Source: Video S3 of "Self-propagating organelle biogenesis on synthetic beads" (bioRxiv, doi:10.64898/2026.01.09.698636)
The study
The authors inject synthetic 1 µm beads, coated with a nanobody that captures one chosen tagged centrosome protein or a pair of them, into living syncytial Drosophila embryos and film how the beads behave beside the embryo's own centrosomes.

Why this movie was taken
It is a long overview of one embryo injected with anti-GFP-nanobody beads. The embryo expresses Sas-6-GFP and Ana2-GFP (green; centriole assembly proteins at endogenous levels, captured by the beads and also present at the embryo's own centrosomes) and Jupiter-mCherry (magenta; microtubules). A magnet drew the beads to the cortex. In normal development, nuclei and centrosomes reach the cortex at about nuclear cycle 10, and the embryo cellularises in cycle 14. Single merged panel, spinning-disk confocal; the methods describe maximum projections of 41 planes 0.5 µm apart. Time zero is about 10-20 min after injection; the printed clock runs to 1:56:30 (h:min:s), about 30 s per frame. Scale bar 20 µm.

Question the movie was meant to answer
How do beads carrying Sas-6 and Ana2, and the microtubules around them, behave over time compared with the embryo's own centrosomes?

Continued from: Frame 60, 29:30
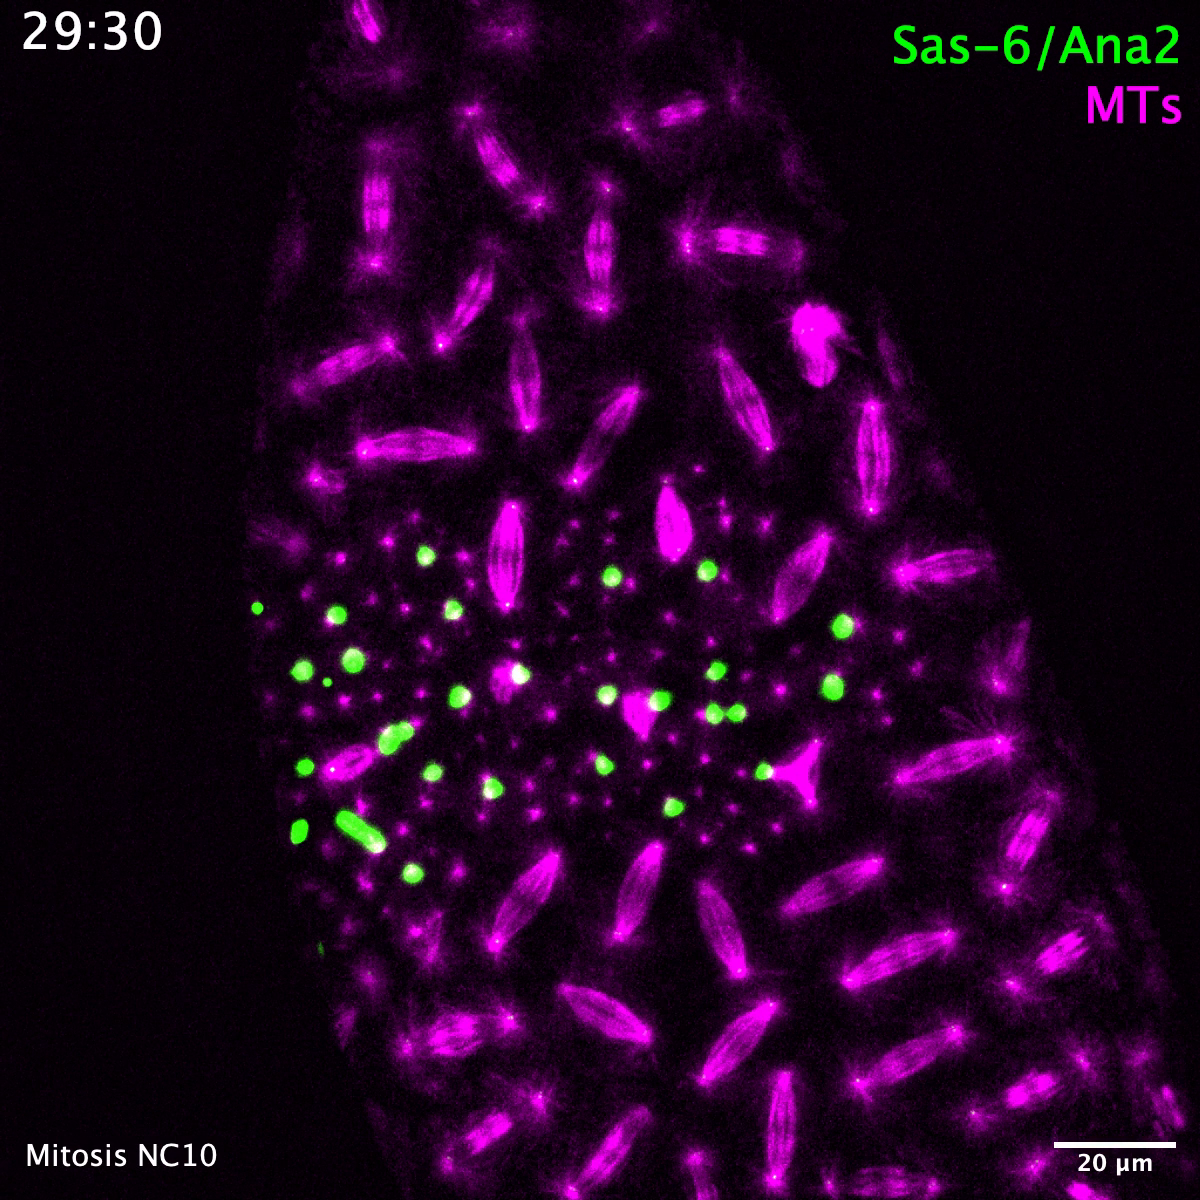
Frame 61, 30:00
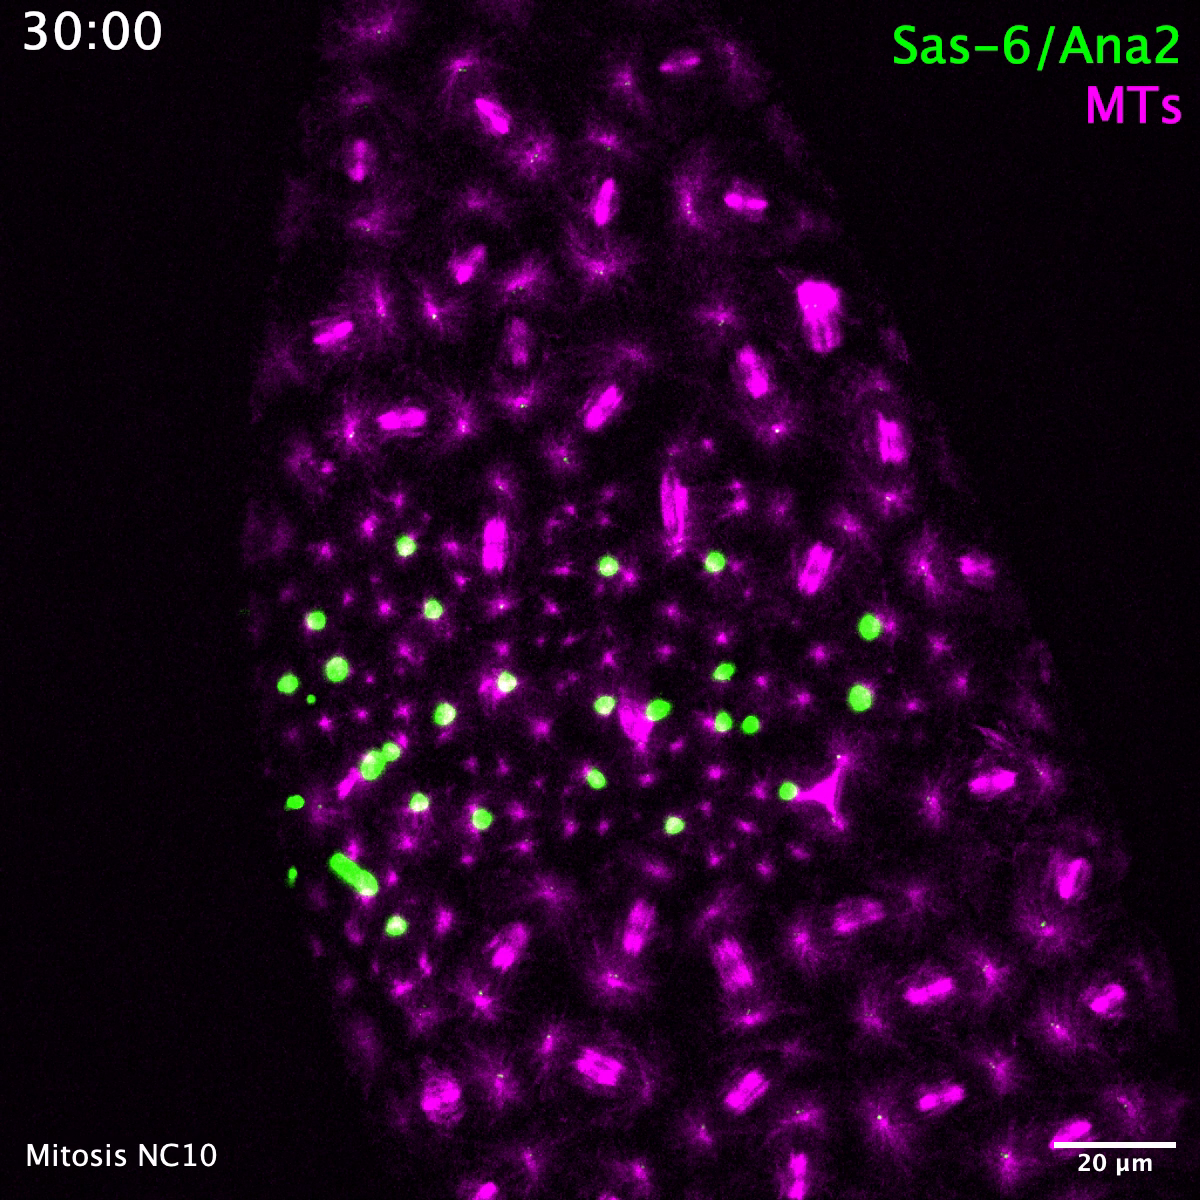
Almost all normal spindles are now in late anaphase or telophase. Spindles beside the beads, which lagged at 29:30, have caught up: short, dense midzones lie between separated poles, most bearing broad asters. Falling Cdk activity probably lets central microtubules bundle and centrosomes rebuild asters. Several poles show closely paired Sas-6/Ana2 dots, consistent with centrioles disengaging.

The three-pointed array barely enlarges and shows no midzone, although its nearest neighbours have divided. This weakens a lagging wave as the explanation and favours a checkpoint delay or a failure of multipolar geometry. Its two bead-free tips carry Sas-6/Ana2 dots, so they are probably endogenous centrosomes, with the bead as a third pole. The abnormal array far from the beads now has parallel, midzone-like bundles, so it seems to be progressing.

Free Jupiter foci grow into small asters while most beads keep only caps. Beads and spindles also move away from the embryo's middle, some by about 8-9 µm, suggesting a cortical or cytoplasmic flow at mitotic exit.

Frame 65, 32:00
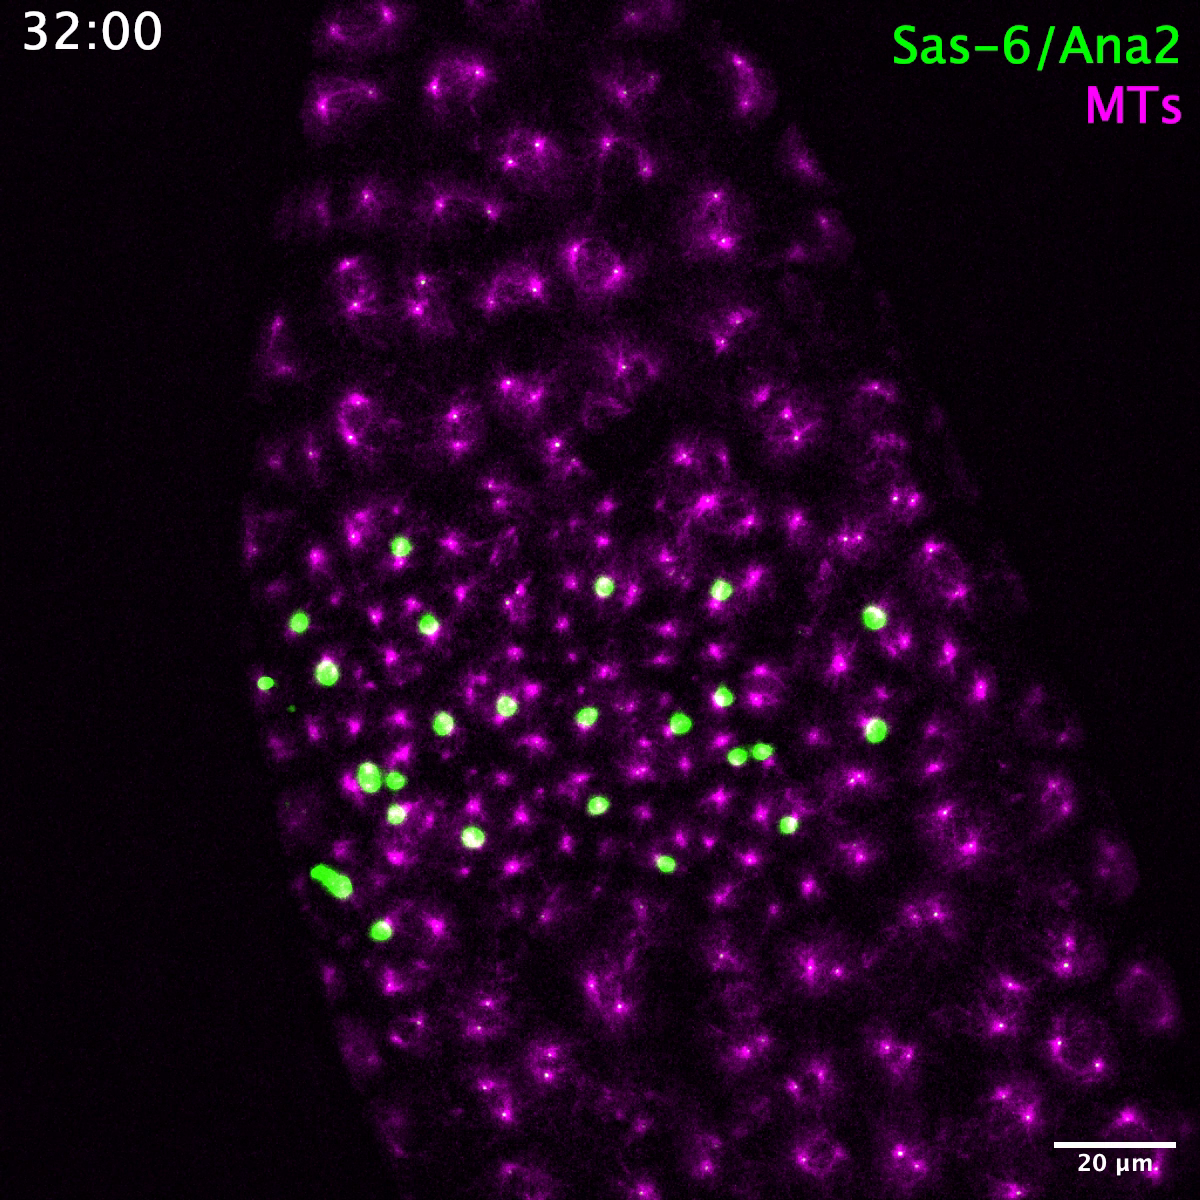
The embryo leaves mitosis 10 and, probably, enters interphase 11. Midzone bundles shorten, round up and fade, first away from the beads, and are nearly all gone by 32:00. With no cytokinesis to complete here, they can simply disassemble. The endogenous centrosomes, many with Sas-6/Ana2 dots, separate into pairs a few micrometres apart, and Jupiter outlines some round daughter nuclei between them.

The three-pointed array collapses abruptly by 30:30. Its two endogenous tips become separate asters, each soon showing paired dots, while a shrinking microtubule remnant beside the bead disappears by 32:00. This weakens my suggestion of a checkpoint delay: any delay was brief, and failure of the multipolar geometry now fits better. Whether its chromosomes segregated cannot be seen. The bead was therefore only a temporary pole.

Free Jupiter foci strengthen into compact, mostly single asters, and Sas-6/Ana2 begins to show inside them. About a quarter of the foci have a faint central dot at 30:30 and nearly half by 32:00, still much dimmer than the dots of endogenous centrosomes. The free asters are thus acquiring a centriole-like core rather than staying shapeless debris, although whether they hold true centrioles cannot be seen. Most beads regain little more than caps, so organising material released from beads may nucleate microtubules better than material still attached.

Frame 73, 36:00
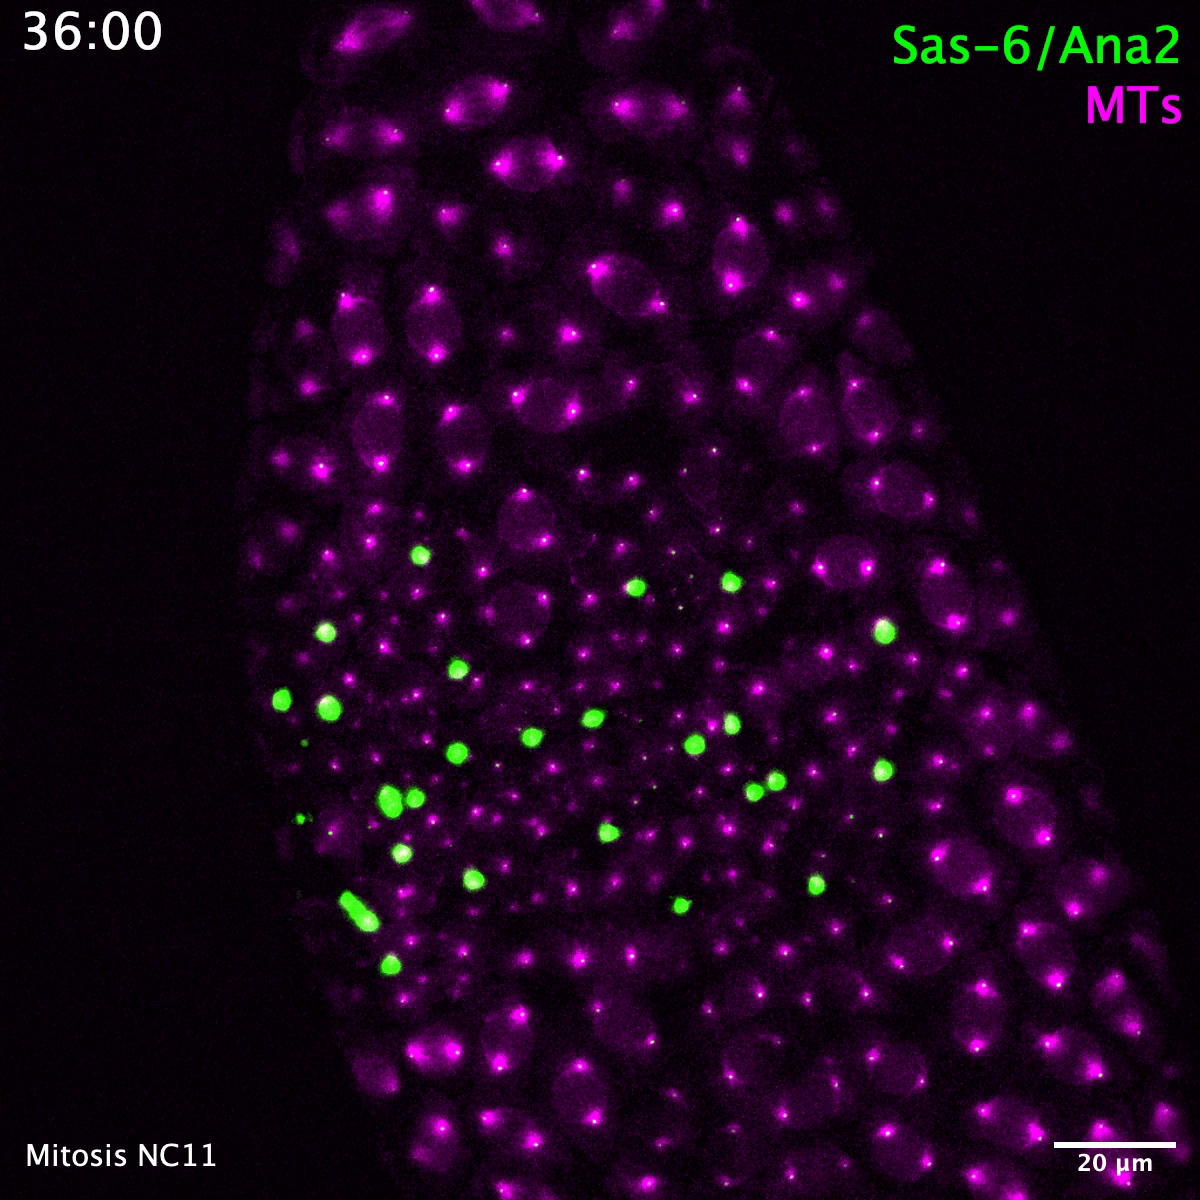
The embryo runs through interphase 11 and enters mitosis 11, about 9-10 minutes after its previous entry. Endogenous centrosomes, many with Sas-6/Ana2 dots, separate to opposite sides of their nuclei by about 34:00, then lose their loose astral microtubules. Jupiter fills many nuclear regions by 35:30-36:00, probably as nuclear envelopes become permeable. Nuclei farthest from the beads are already gathering dense polar microtubules, while those beside them fill only faintly, repeating the lag seen in mitosis 10.

The beads again lose Jupiter before spindles form. Several central beads are nearly bare by 33:30, and most others fade by 36:00. This second repetition strengthens the case for cell-cycle control of their nucleation.

The free asters mature while the beads decline. By 33:30 more than half have a Sas-6/Ana2 dot at their centre, and by 36:00 about two thirds to three quarters; the dots also brighten, though they stay weaker than endogenous ones. Early in this interphase the dotted asters hold about as much Jupiter as endogenous centrosomes, then shrink into small foci as mitosis approaches. Most are not paired around a visible nucleus, so organising centres seem to outnumber nuclei here. They behave like centrosomes built around bead-derived particles, though stray endogenous centrioles could contribute. A few dots nearest the beads carry little Jupiter, so not all particles organise microtubules equally.

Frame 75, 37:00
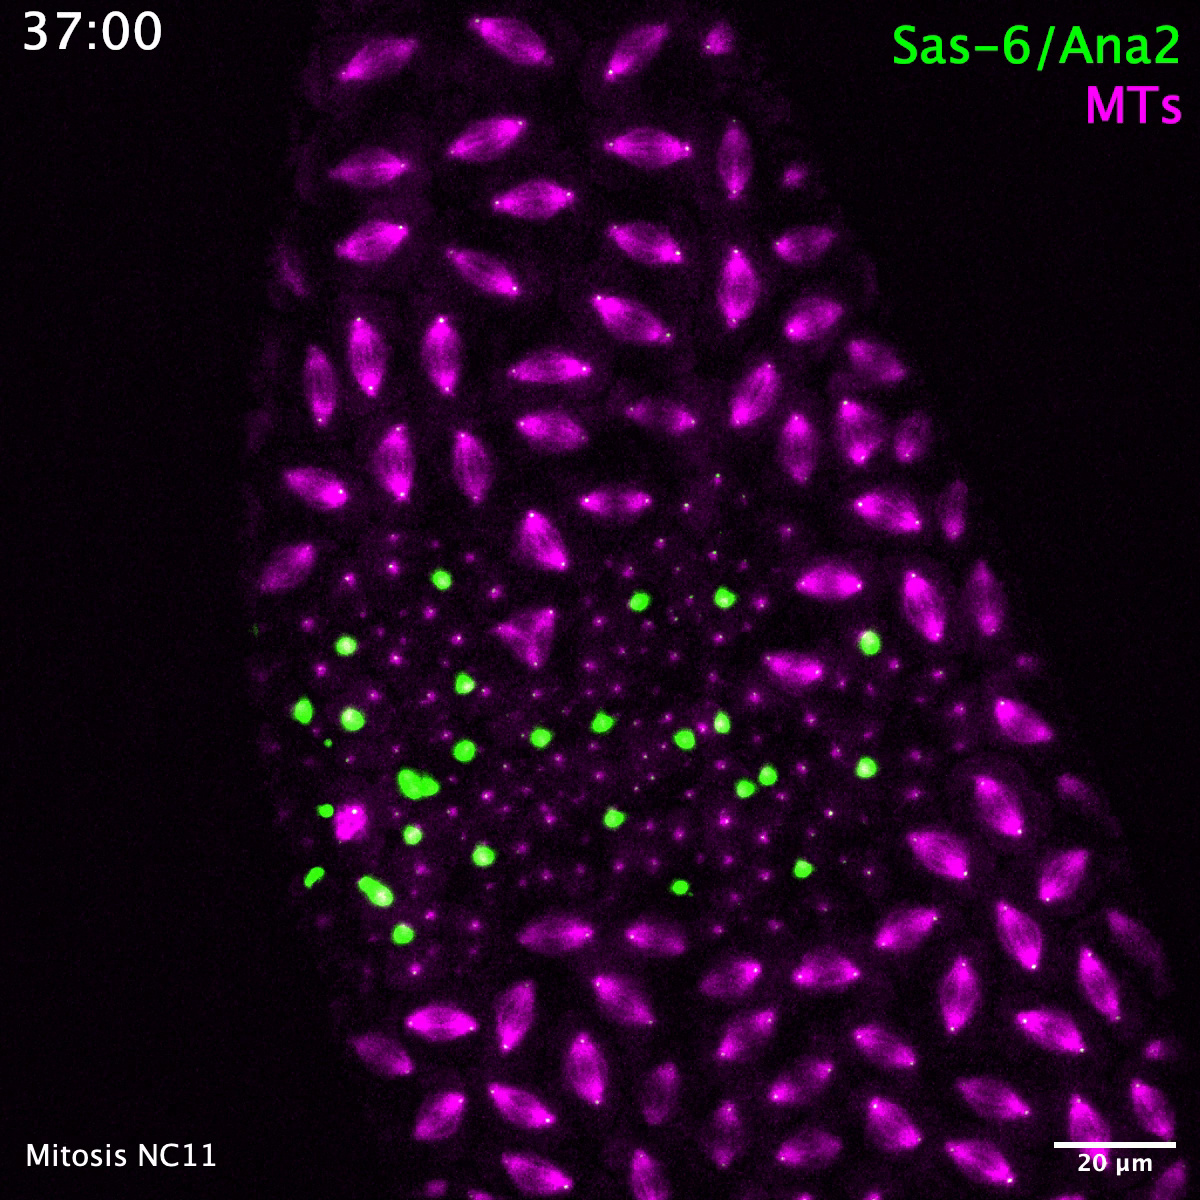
The endogenous spindles assemble within about a minute, probably reaching metaphase by 37:00. Jupiter that was concentrated at the poles fills the nuclear regions as dense, tapered bundles, with Sas-6/Ana2 dots at most poles. Spindles bordering the bead zone again start late and catch up.

Inside the zone, the beads stay nearly bare and the many free foci shrink without forming spindles. They probably lack the nearby chromosomes, which from other work supply local signals that stabilise spindle microtubules.

Where nuclei are present, extra foci can still interfere. One nucleus bordered by several foci forms a three-pointed array with no bead at any tip, so shed material or stray centrosomes may supply poles without bead contact. Its neighbour, triangular at 36:30, becomes more nearly bipolar, consistent with pole clustering. Near the edge beads, another faint region condenses into a compact, poorly polarised mass.

One faint nuclear region flanked by Jupiter-poor Sas-6/Ana2 dots builds no visible spindle; weak centrosomes or nuclear damage are possible causes.

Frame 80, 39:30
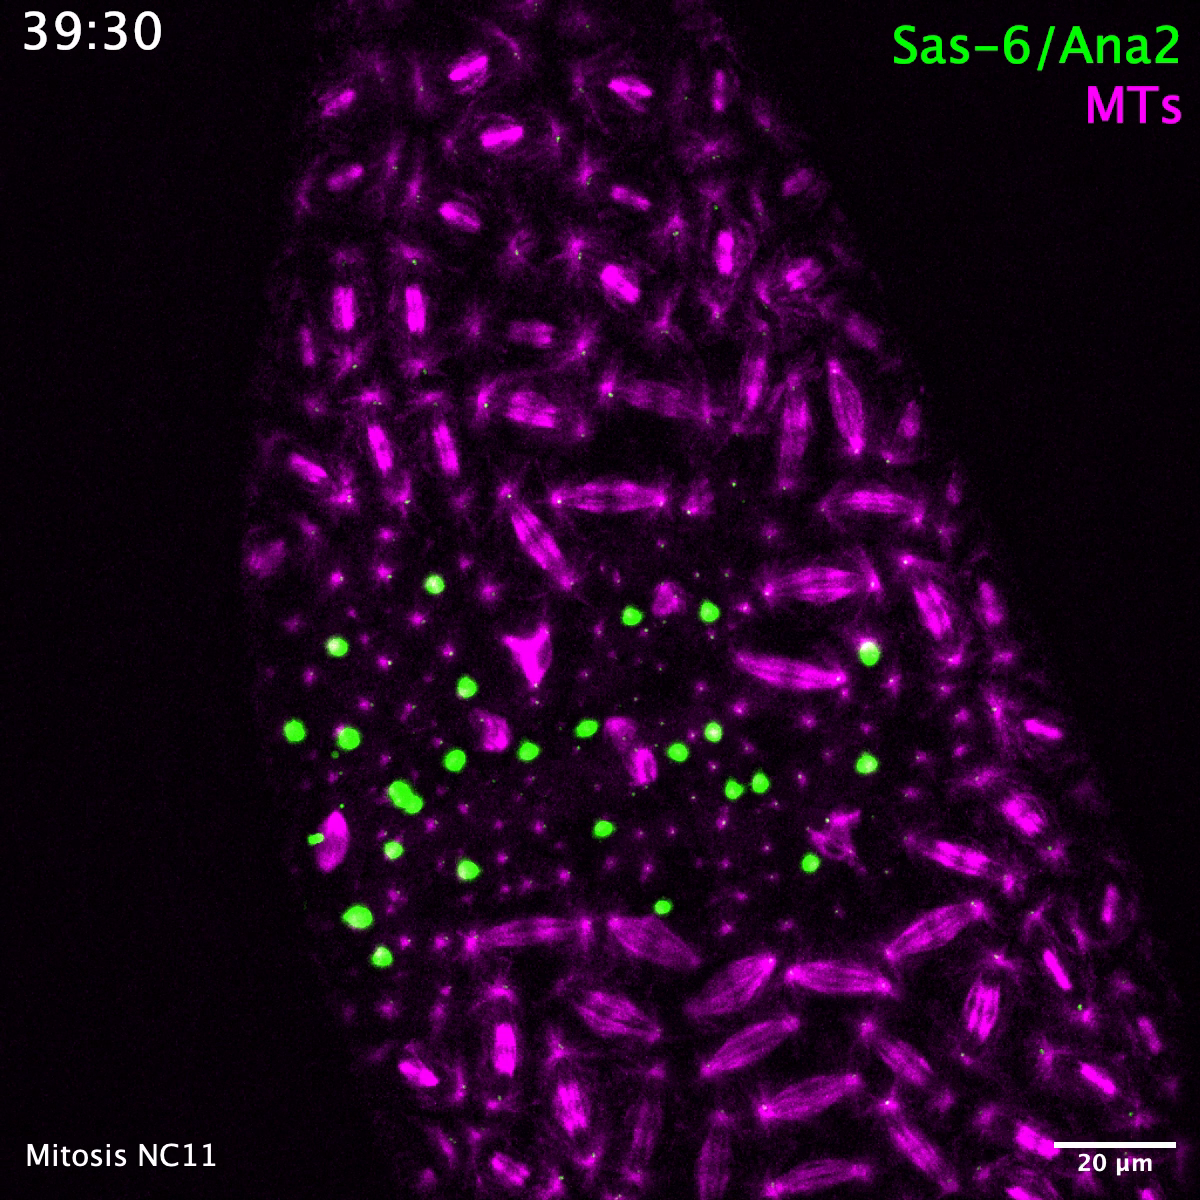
Mitosis 11 passes from metaphase into anaphase, again as a wave that reaches the bead zone last. Spindles change little until 38:00, then those farthest away elongate by 39:00; by 39:30 they have short, dense midzones and regrowing polar asters. Spindles bordering the beads are only now elongating, one from about 12 to 19 µm.

Inside the zone, several small, irregular Jupiter masses appear from about 38:00-38:30 and thicken as neighbours divide. They probably form around chromatin from damaged or poorly centrosome-connected nuclei, because chromatin can support microtubule assembly, although late-entering nuclei are possible. This corrects my last note: the faint nucleus with Jupiter-poor Sas-6/Ana2 dots does build a small, late array, and the zone is probably not free of chromosomes.

The bead-free three-pointed array sharpens but does not elongate, and the mass beside the edge beads becomes lens-shaped without a visible midzone. Nearby spindles progress regardless, so any delay is local. Most beads remain Jupiter-poor.

